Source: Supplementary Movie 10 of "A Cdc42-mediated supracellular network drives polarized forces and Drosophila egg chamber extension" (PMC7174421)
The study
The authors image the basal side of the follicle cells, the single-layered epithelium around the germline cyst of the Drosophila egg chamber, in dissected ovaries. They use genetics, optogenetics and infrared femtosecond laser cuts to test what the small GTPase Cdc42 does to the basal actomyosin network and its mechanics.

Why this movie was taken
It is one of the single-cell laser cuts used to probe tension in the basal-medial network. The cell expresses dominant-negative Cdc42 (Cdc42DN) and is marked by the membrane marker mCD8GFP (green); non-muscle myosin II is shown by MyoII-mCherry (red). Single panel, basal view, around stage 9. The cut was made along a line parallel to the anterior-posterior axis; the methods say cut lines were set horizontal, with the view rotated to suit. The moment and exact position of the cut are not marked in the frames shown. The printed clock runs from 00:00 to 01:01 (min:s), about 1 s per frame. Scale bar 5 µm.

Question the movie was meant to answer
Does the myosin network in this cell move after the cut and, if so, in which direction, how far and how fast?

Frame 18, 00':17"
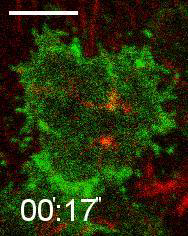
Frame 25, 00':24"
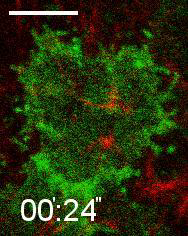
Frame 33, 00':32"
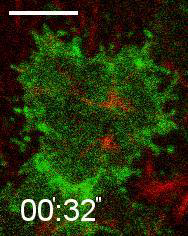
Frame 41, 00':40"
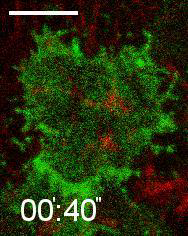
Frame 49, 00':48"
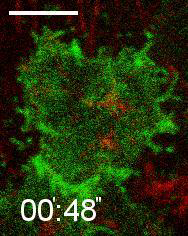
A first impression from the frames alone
After the network goes slack, membrane fills in at both margin sites that the MyoII links point to. Seen: a fine MyoII line from the cluster (traceable by about frames 16-20, clearest at frame 48) ends at the gap between two mCD8GFP-rich margin segments. That gap closes into a thin continuous ridge from about frame 42 and is smooth by frame 62. On the other side, the arm and its mCD8GFP streak point to a margin notch, where small rounded protrusions appear from about frames 49-55. Both fill-ins come after recoil stops near 00:30. Inference: thin actomyosin tethers may hold the margin back locally, so cutting their shared hub lets membrane advance at each insertion about 10-20 s later. The notes treat these as unrelated ruffling; the shared geometry and order suggest a possible link. With only two sites on a generally ragged margin, coincidence remains quite possible.

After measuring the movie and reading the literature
Cut cell's edge changes widely, not just at tethers
In one laser-cut fly follicle cell, membrane fills in at two edge sites that myosin strands point to, but four strand-free sites on the same edge fill in too, so no special link to the strands is shown.

What this movie cannot test comes first: only one frame precedes the cut, and no uncut Cdc42DN cell was filmed at one second per frame. So I can ask whether edge changes favour strand ends, but not whether the cut caused them.

The cell makes dominant-negative Cdc42, and its basal myosin is gathered into an aster that the cut splits. The first reader saw membrane later fill the edge at two places that myosin strands point to. Both fill-ins are real. Signal in the lower gap rises from 85 to 127 and in the upper notch from 20 to 72; an odd-versus-even-frame control shows no such change. The timing needs correcting. One notch spike precedes the cut and a second appears at about frames 13-21. Both rises begin at about frames 17-19, before 00:30, though more than half of each comes later. Recoil after frame 2 is small and nearly over by about frame 22.

The link to strands fails its main test. With five visible strands extended to a traced margin, gain at their ends matches the rest of the edge (7.8 against 6.8, p=0.35). None of 36 analysis settings gave p below 0.30. An artificial rise of the observed size added at three strand ends was detected (p=0.01); one half that size was not. The two biggest gains have no strand, and two of five strands end at quiet edge. Four strand-free gain sites also fill in, three starting at frames 15-18 and one at frame 35. On the other side, the lower gap ranks at the 96th percentile for net change, and three of five strand ends lie fairly high for local gain. A single-site effect is therefore possible. A marked neighbour also touches the cell at that gap.

The plainest reading is an edge that extends and withdraws in many places, perhaps more so after the cut. Movie 2, uncut, reshapes by eye between frames, but my turnover measure there was too close to noise to compare rates. Control cuts change less, with smoother margins and a different genotype.

The paper shows such Cdc42DN cuts only to 6 s (Fig. 6c; Supplementary Fig. 10b). Its Fig. 7h, the nearest result, finds mostly recoil of filopodia beside cut fibres, although those belong to a neighbouring cell. In cultured cells, cutting a stress fibre speeds actin growth at its end (PMC4714978), so the tether idea is physically reasonable. It is not shown here.

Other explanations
1. Tether release at ray insertions (about 7%). Needs ray-end excess: tested, came out negative. Needs uncut controls: cannot be run. For: ray and gap coincide at the bottom; the streak fades as the notch fills. Against: ray-free sites fill alike; rays persist to late frames.
2. General rise in edge activity after the cut or laser exposure (part of the 85%; about 15% on its own). For: five of six tracked sites start at frames 15-19; change is larger than in control-cell cuts (SD 15.3 v 10.1 and 11.7). Against: those controls differ in genotype and margin shape. The Movie 2 turnover comparison is uninformative: 1.91 per 30 s frame, against 2.22 at 30 s lag here with a noise floor of 1.70, with different pixel size and no noise floor for Movie 2.
3. Focus change or the adjoining marked cell's membrane as main cause (about 8%; a likelier contributor at the bottom gap). For: a marked cell touches there. Against: gains and losses are intermixed round the rim (14 gain, 19 loss blobs). No z data, so untested.
4. Noise: excluded.

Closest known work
PMC7174421 (opened in passages; source) is nearest: same tissue, membrane protrusions followed for a minute after stress-fibre cuts; result mostly recoil, and a control group with some extension and recoil shows that protrusions change without their fibre being cut. PMC4714978 (opened in passages): U2OS cells, laser-cutting a ventral stress fibre raises actin polymerisation at its end adhesion about 10-fold, to about 0.23 um/min; same idea as the tether rival, but actin and not membrane advance. PMC7263567 (opened in passages): follicle-cell basal lamellipodia, filopodia and dynamic cortical protrusions in integrin mutants; no fill-in after a medial cut seen. PMC4900667 (search abstract only): membrane tension limits actin assembly in neutrophils, a global effect. What is left as new: only the descriptive geometry in one cell, without a demonstrated link.

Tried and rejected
Repeated frames: none. Lateral drift: too small, corrected. Automatic mask with angular bins: included the adjoining clone and missed the bottom gap; it also gave no ray excess (rotation p=0.81). Replaced by a traced margin with 114 positions, varied in 36 settings with positive controls. Mask turnover in Movie 2 against the main movie: uninformative, near noise. Control cuts compared but not used as proof. My earlier draft said ray-free sites all began at about the same time; one of four began at frame 35.

